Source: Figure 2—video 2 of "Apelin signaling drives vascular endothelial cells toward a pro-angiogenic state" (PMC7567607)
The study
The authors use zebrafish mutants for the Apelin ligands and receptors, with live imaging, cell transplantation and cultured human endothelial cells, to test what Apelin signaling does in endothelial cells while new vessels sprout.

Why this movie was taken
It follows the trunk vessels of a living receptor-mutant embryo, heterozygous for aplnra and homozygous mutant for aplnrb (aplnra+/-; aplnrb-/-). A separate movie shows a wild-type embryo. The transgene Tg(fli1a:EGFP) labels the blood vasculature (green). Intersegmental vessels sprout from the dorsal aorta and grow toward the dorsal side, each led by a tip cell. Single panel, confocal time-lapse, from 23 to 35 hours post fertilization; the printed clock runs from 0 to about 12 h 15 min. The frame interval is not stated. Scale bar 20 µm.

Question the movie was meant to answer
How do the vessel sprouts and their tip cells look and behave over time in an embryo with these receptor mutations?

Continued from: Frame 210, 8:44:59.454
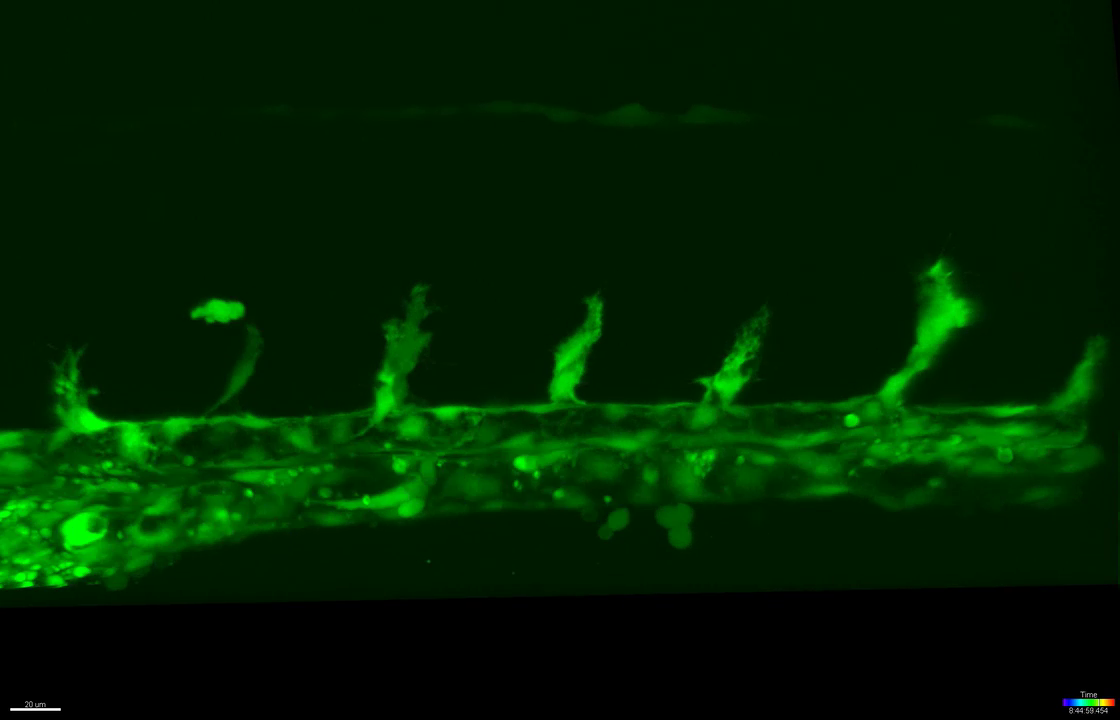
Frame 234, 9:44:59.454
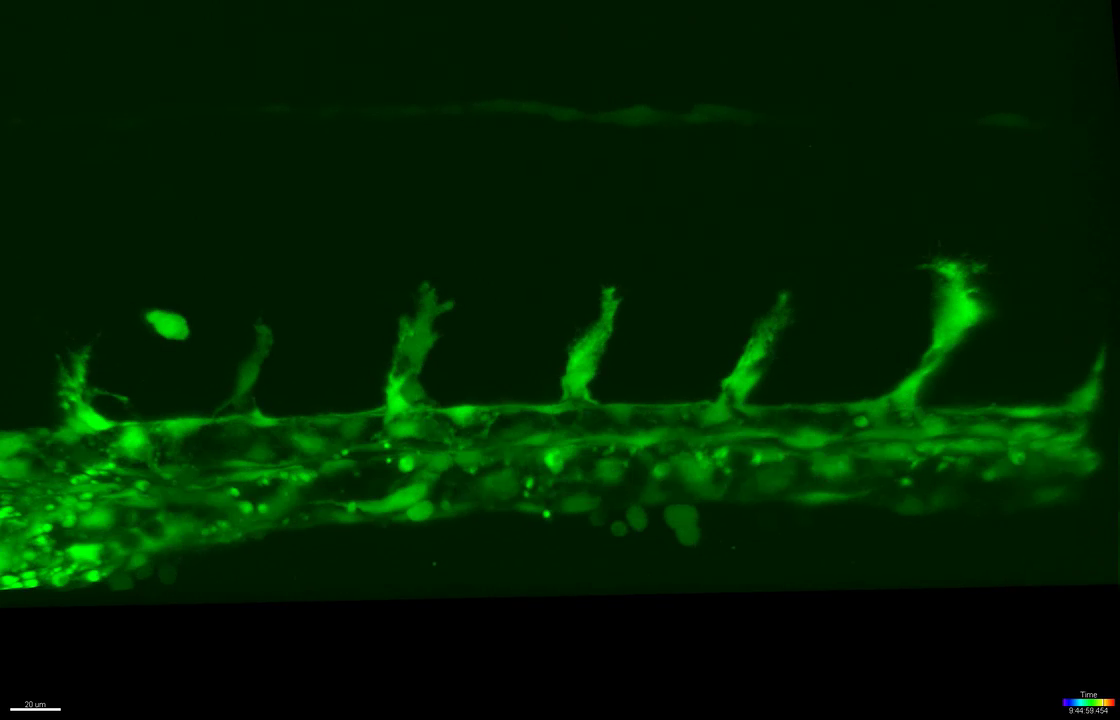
The lead tip cell of the longest sprout turns its probing sideways. In the last half hour its pointed crown flattens into filopodia spread about 25 µm along the body axis, with no clear dorsal gain, so the repolarization I suggested last time did not hold. The tip is roughly halfway to the dorsal margin, perhaps near the horizontal myoseptum. There wild-type tip cells make one long dorsal filopodium and elongate, while aplnrb mutant tip cells fail to [PMC11225789]. The sideways spread without a dominant dorsal leader fits that failure.

The former T-shaped bud keeps polarizing: it loses a basal side protrusion, slims and climbs about 6 µm. Its neighbour gains 2–3 µm, and the next one mainly branches at its tip. The end sprout throws a thin process sideways, low on its stalk. Beside the small second sprout's tail, the aortic wall peaks into a small point, possibly strengthening the weak link. The once-collapsed bud begins to drift out of view, so its apparent shortening is not regression.

The amoeboid cell crawls about 20 µm toward the end sprout, becomes three-lobed, then compacts and stalls short of it. The cavity-bearing cell briefly forms a complete ring, then loses its cavity within 15 minutes, leaving phagocytosis unproven.

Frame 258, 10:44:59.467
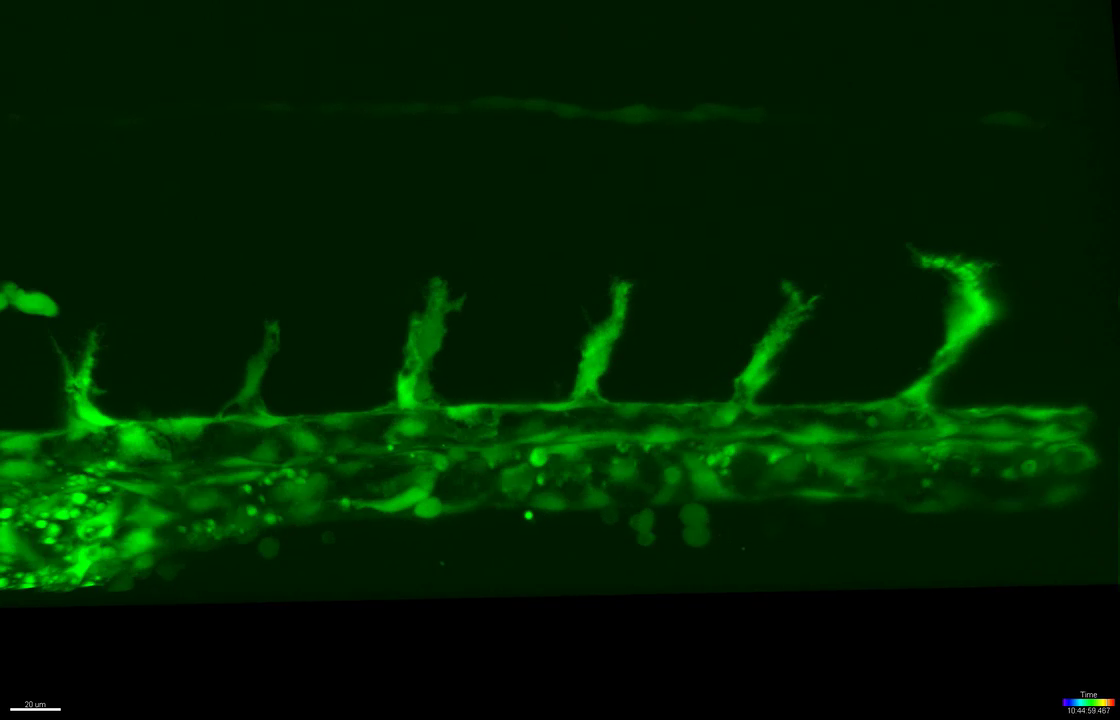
The lead tip cell of the longest sprout commits further to a sideways course: one arm of its spread crown lengthens by about 9 µm along the body axis while its end rises, and the cell body hardly climbs. It is probably following cues at a midway boundary, though the myoseptum is not visible here.

At nearly 34 hpf, no sprout in view has reached the dorsal margin. In the wild-type embryo filmed for comparison, every sprout in view was already about 95 µm or more above the aorta by 9:36, and several had joined, so slow migration is clear in this embryo. Weakened Apelin signaling is a likely cause, since aplnrb mutant tip cells also migrate slowly in later work [PMC11225789].

The end sprout climbs best, by about 7 µm, as it withdraws its low side process and keeps two dorsal prongs. The former T-shaped bud forks at its tip and gains 3–5 µm; its neighbours gain less. The aortic point meets the small second sprout, giving it a two-legged base and probably a firmer anchor.

The amoeboid cell's stall was temporary: it crawls roughly 60 µm, passing the end sprout's tip and starting to leave view, as a patrolling myeloid cell would.

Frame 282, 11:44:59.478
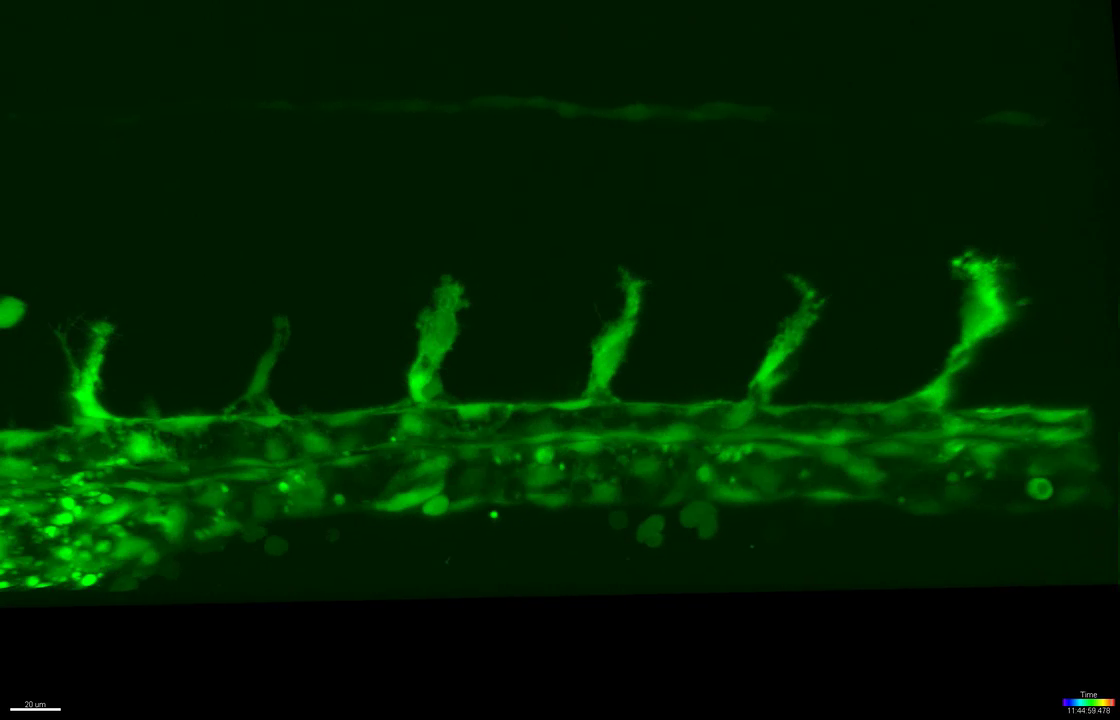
The lead tip cell of the longest sprout abandons its sideways excursion. Allowing for embryo drift, its long arm shortens by about 10 µm over the hour, with the largest loss in the first half, and gathers into a compact, knobbly crown with no dorsal gain. I called that arm a commitment, but it now looks like one more unstabilized probe. The stalk behind it still tethers the cell to the aorta.

The other tip cells keep this pattern of active protrusion with little travel. The former T-shaped bud throws a thin dorsal prong that adds only 2–3 µm, and its neighbour gains about 5 µm, the best here. The end sprout adds 3–4 µm. The small second sprout keeps its two-legged base. At nearly 35 hpf all sprouts remain well short of the dorsal margin, which wild-type sprouts had reached or nearly reached hours earlier. Weakened Apelin signaling remains the likely cause, though one embryo per genotype cannot prove it.

The amoeboid cell rounds up and lingers at the field edge instead of leaving. Near the longest sprout, a bright ring-like cell appears in the vein region; its identity is unclear.

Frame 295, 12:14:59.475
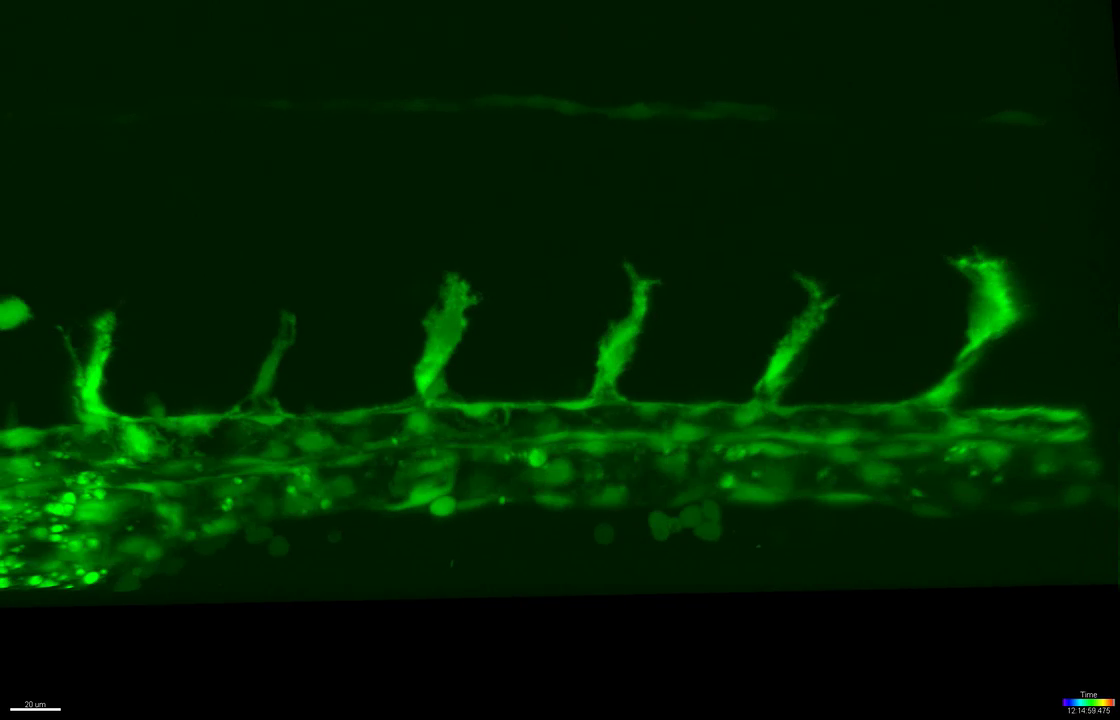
The tip cells end the movie as they spent most of it, remodelling protrusions with little travel. The longest sprout's lead cell withdraws a side spike and flattens its crown without rising. Two sprouts midway along the row keep forked tips, one fork opening wider, so competing protrusions still aren't resolved into a single dorsal leader. The end sprout climbs most, by about 3 µm. The small second sprout gains about 2 µm as its thin tip opens into a loop, probably two strands around a gap rather than a lumen.

At about 35 hpf the sprouts span roughly a third to just over half of the aorta-to-dorsal-margin distance, and none has joined a neighbour. In the wild-type embryo, by 9:36, four of the seven sprouts in its row had joined at the dorsal side, one had formed a T-shaped top, and two were close below. Initiation, filopodia and at least one tip-cell division all occurred here, so the likely weak step is sustained migration. Reduced Apelin signaling is the likely cause, although these are single embryos.

The amoeboid cell lingers at the field edge. The ring-like cell is gone within 15 minutes, suggesting a mobile cell, while blood-lineage cells below the vein gather into a chain.

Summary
Tip cells lead intersegmental vessel growth: they leave the dorsal aorta, explore with filopodia, and pull the sprout dorsally while following cells keep it attached. Here fli1a:EGFP-labelled endothelial cells had already sprouted at 0:00, at regular intervals but unequal lengths.

Until about 4 h, protrusions formed, forked and collapsed, and advances were intermittent. From about 3 h a broad, ruffled bud narrowed and slowly caught up. At 4–5 h the longest sprout's tip cell rounded up; by 5:00 it had divided along the sprout axis into two even-sized daughters, and by 5:45 it had regrown filopodia. From 9:30 the longest sprout's tip cell probed sideways, then withdrew that arm by 11:45 without climbing.

By 12:15 the sprouts measured about 40–65 µm, a third to just over half of the way to the dorsal margin. The longest had gained only about 36 µm, roughly 3 µm per hour. No sprout joined a neighbour. A fast amoeboid cell, probably myeloid, visited one sprout at 7–9 h.

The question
In this aplnra+/-; aplnrb-/- embryo, sprouts start and their tip cells stay active, extending filopodia and in one case dividing, but net dorsal migration is slow and patchy. The 0:00 and 2:45 frames show initiation and filopodia; 6:45 shows the regrown crown after division; 9:45 shows sideways probing; 12:15 shows all sprouts still short and unconnected. The likely weak step is turning protrusion into sustained dorsal advance.

The wild-type movie sharpens this. Its sprouts already spanned about 30–85 µm at the same nominal start and climbed at 5 µm per hour or more. By 9:36 all were at least about 95 µm tall, and four of seven had joined. So part of the delay precedes this recording, and part is slower climbing within it. Later work on aplnrb mutants also found slow tip cells that fail to form a dominant dorsal filopodium or elongate [PMC11225789]. With one embryo per genotype, exact stage and trunk level may differ. aplnrb mutants also have small hearts [PMC4859801], so indirect effects remain possible; cell-specific rescue or transplantation would separate them.

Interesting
1. The tip cell's division (4:45–5:00) did not speed its sprout: climbing stayed slow afterward. The daughters looked even in size, as reported for aplnrb mutants, whereas wild-type divisions leave a larger leading daughter [PMC11225789]. The division is near certain; even size rests on projected area in one cell. Nuclear and membrane reporters in many mutant and wild-type sprouts would test whether a small leading daughter slows the sprout.

2. The amoeboid cell moved about 70 µm in 45 minutes, so at least one labelled cell migrated fast in this embryo. It lingered at a sprout tip, then left. A macrophage is likely, a role in the sprout speculative. An mpeg1 reporter would test identity, and macrophage depletion function.

3. Small, bright, round bodies accumulate around the vein near the youngest sprouts, rising from about 4:30. The wild-type embryo shows few throughout. They could be cell fragments, vesicles or blood-lineage cells. The accumulation is clear, its nature unknown. If it reflects death or light damage in this embryo, it could also slow sprouts, although the sprouts were short before it began. Death markers and unimaged siblings fixed at 35 hpf would distinguish these.

